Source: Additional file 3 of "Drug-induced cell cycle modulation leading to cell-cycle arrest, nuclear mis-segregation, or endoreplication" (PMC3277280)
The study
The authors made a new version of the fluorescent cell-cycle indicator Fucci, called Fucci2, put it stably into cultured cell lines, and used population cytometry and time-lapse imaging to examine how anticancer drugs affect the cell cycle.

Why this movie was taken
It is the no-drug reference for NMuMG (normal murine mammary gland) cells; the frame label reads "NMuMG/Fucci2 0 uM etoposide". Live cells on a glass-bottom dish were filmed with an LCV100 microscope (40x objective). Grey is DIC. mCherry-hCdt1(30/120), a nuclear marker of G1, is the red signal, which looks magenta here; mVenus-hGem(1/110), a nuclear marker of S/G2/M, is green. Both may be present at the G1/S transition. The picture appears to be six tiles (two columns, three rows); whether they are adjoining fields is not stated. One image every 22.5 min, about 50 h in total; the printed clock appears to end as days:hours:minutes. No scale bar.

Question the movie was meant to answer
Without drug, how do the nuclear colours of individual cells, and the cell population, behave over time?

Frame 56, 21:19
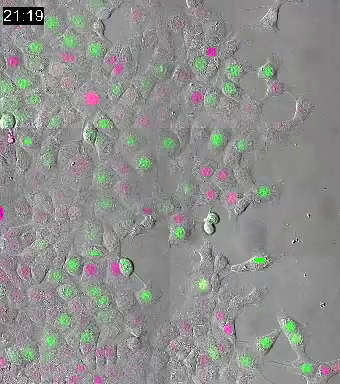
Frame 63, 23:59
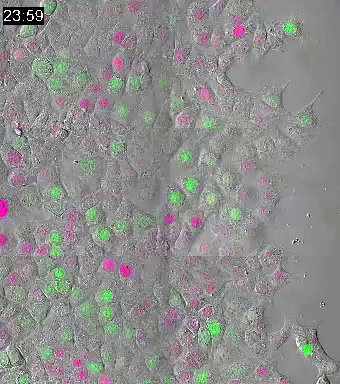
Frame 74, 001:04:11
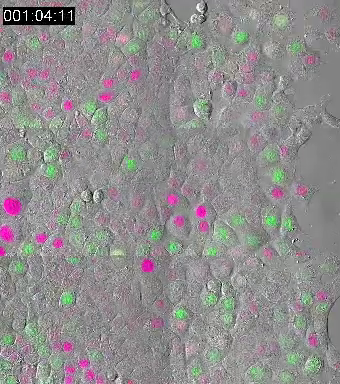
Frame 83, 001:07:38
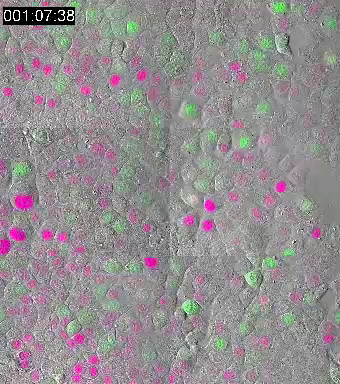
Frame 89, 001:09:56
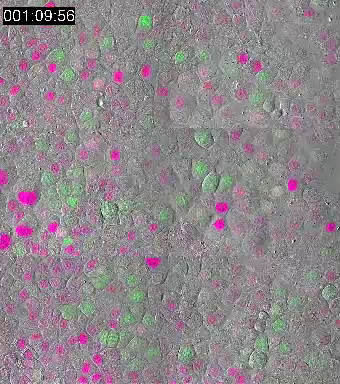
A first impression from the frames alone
Very large, probably polyploid nuclei sit in mCherry for about 29 h while neighbours keep cycling. Seen: the giant nucleus enters at the left edge by about 21:19 and stays intensely mCherry-positive to the end. It becomes indented or bilobed without mitotic rounding, then looks rounder again, and a similar large nucleus persists below it. Around them, ordinary cells lose mVenus and divide for many hours, so their arrest comes before the sheet-wide one. Inference: failed cytokinesis or fusion may have produced tetraploid cells held in G1 (p53/LATS2-type tetraploidy arrest or senescence), giving a spontaneous arrest in the no-drug control. Such cells could be confused with drug-induced enlarged G1 cells. The other large mCherry cell did divide, so size alone does not impose arrest.

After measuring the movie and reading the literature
Untreated giant nucleus stays red for a day
In the no-drug dish, two enlarged nuclei (about three and two times the usual area) kept the red G1 marker for about a day without dividing, but normal-sized cells did so too and three other enlarged nuclei moved on, so size cannot be given as the cause.

What cannot be tested comes first: there is no DNA stain or arrest marker, and the giant arrives from outside the picture. Ploidy and cause are inference.

The two named nuclei are real and enlarged (2 of 2). The giant is in view in all 72 frames from 60 to 131, about 27 h, at three times the median mCherry nuclear area, with no rise of mVenus and no division seen. The second nucleus is twice the median and behaves alike. An equally bright nucleus of ordinary size measures 84-113 px against 219, so saturation is not the reason. 'Bilobed' is generous; the outline is notched for some hours but nearly convex. About the first 16 h of the hold falls while the field still has many mVenus-positive cells (39-59 to frame 96, 7 at frame 108).

The meaning is weaker. Four other red nuclei followed in 66 of 66 frames, with no ambiguous tracking step, also stay red; two are ordinary in size (1.05 and 1.09 times median) and two modestly enlarged (1.30, 1.49). Of five enlarged red nuclei followed, only two held. One in this movie gained green late, rounded up still reddish and appeared to divide. Two in the 1 uM etoposide movie, already about twice the median size within 1.5 h, turned pink, yellow and green. Large size therefore does not impose arrest, though a weak association is not excluded. The cell that divided also shows that bright red can persist close to mitosis.

Polyploidy is plausible: the giant's size is near the late median of the 10 uM nuclei (232 px, broad range), a class the paper shows to be 4C. Against it, the paper's untreated 4C gallery at 24 h looks entirely green.

The paper does not report these cells, although large magenta nuclei are visible, unmarked, at the left edge of its 36 h and 48 h untreated panels in Fig 6B; Fig 6A lists 0 uM as 100% normal cycling. The nearest opened paper describes spontaneous p21-dependent G1 arrest in untreated cells; another finds that tetraploidy or size alone does not stop the cycle.

Verdict: two rare enlarged nuclei sharing a long G1/G0 with some ordinary cells (about 50%); size-caused arrest about 20%. What is left is a modest caution about identifying drug-made 4C cells by size and colour alone.

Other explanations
1. Polyploidy-triggered G1 arrest (p53/LATS2; failed cytokinesis or fusion), about 20%. For: the two named cells are enlarged and held; a weak size association remains. Against: 3 of 5 enlarged nuclei progressed (two under 1 uM etoposide), 2 normal-size nuclei held; no mitotic failure or fusion seen.
2. Spontaneous G2-to-G1 collapse or endoreplication giving a 4C G1 cell, about 12%. For: known after DNA damage. Against: no green-to-red change in view; the giant enters red.
3. Bright reporter expression or slow mCherry loss, so red is not a clean G1 mark, about 10%. For: a third enlarged cell is red from about frame 28; green at its centre rises only from about frame 52 (54 to 128 by frame 58), it rounds up reddish at 61 and two red daughters appear at 62. Against: it still showed green and mitosis, the giant neither.
4. Two overlapping nuclei, about 4%. Against: one nearly convex outline, moving as a unit.
5. Dying cell, about 4%. Against: fluorescence retained; dying cells lose Fucci signal in this study.

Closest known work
Nearest: PMC5364389 (passages opened): untreated non-transformed RPE1 cells spontaneously enter p53/p21-dependent G1 arrest (CDK2-low G1 cells 16%). Same: an untreated subset held in G1 while others cycle. Differs: no enlarged nuclei in the passages read.
PMC3277280 (source, opened): 10 uM etoposide gives large red 4C NMuMG nuclei, stable to 96 h. Same look; differs in drug.
PMC12316910 (passages opened): G2 damage collapses RPE1 cells to a tetraploid G1-like arrest; few tetraploids in untreated cultures.
PMC554097 (passages opened): tetraploidy, size or failed cytokinesis alone do not arrest human fibroblasts; agrees with 3 of 5 enlarged nuclei progressing.
PMC5287111, PMC4224386, PMC8703172: search abstracts only.
Left as new: only that two enlarged nuclei in this untreated NMuMG movie are among the spontaneous holders.

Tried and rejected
Fixed threshold merges the giant with neighbours late; replaced by watershed and half-maximum outlines. Seeded tracking of the giant merges at frames 119-131, not used there. Survival counts of all 34 red nuclei at frame 66 rejected: several tracks converge on one end nucleus; replaced by four audited tracks without ambiguous steps. Saturation as cause of size rejected. First description of all four control nuclei as normal-sized withdrawn: two are 1.30 and 1.49 times median. Expectation that the large 1 uM nuclei would repeat the hold: failed, both turned green. Positive control for the colour readout: a bright red seam nucleus turns pink, yellow-green and appears to divide by about frame 54.

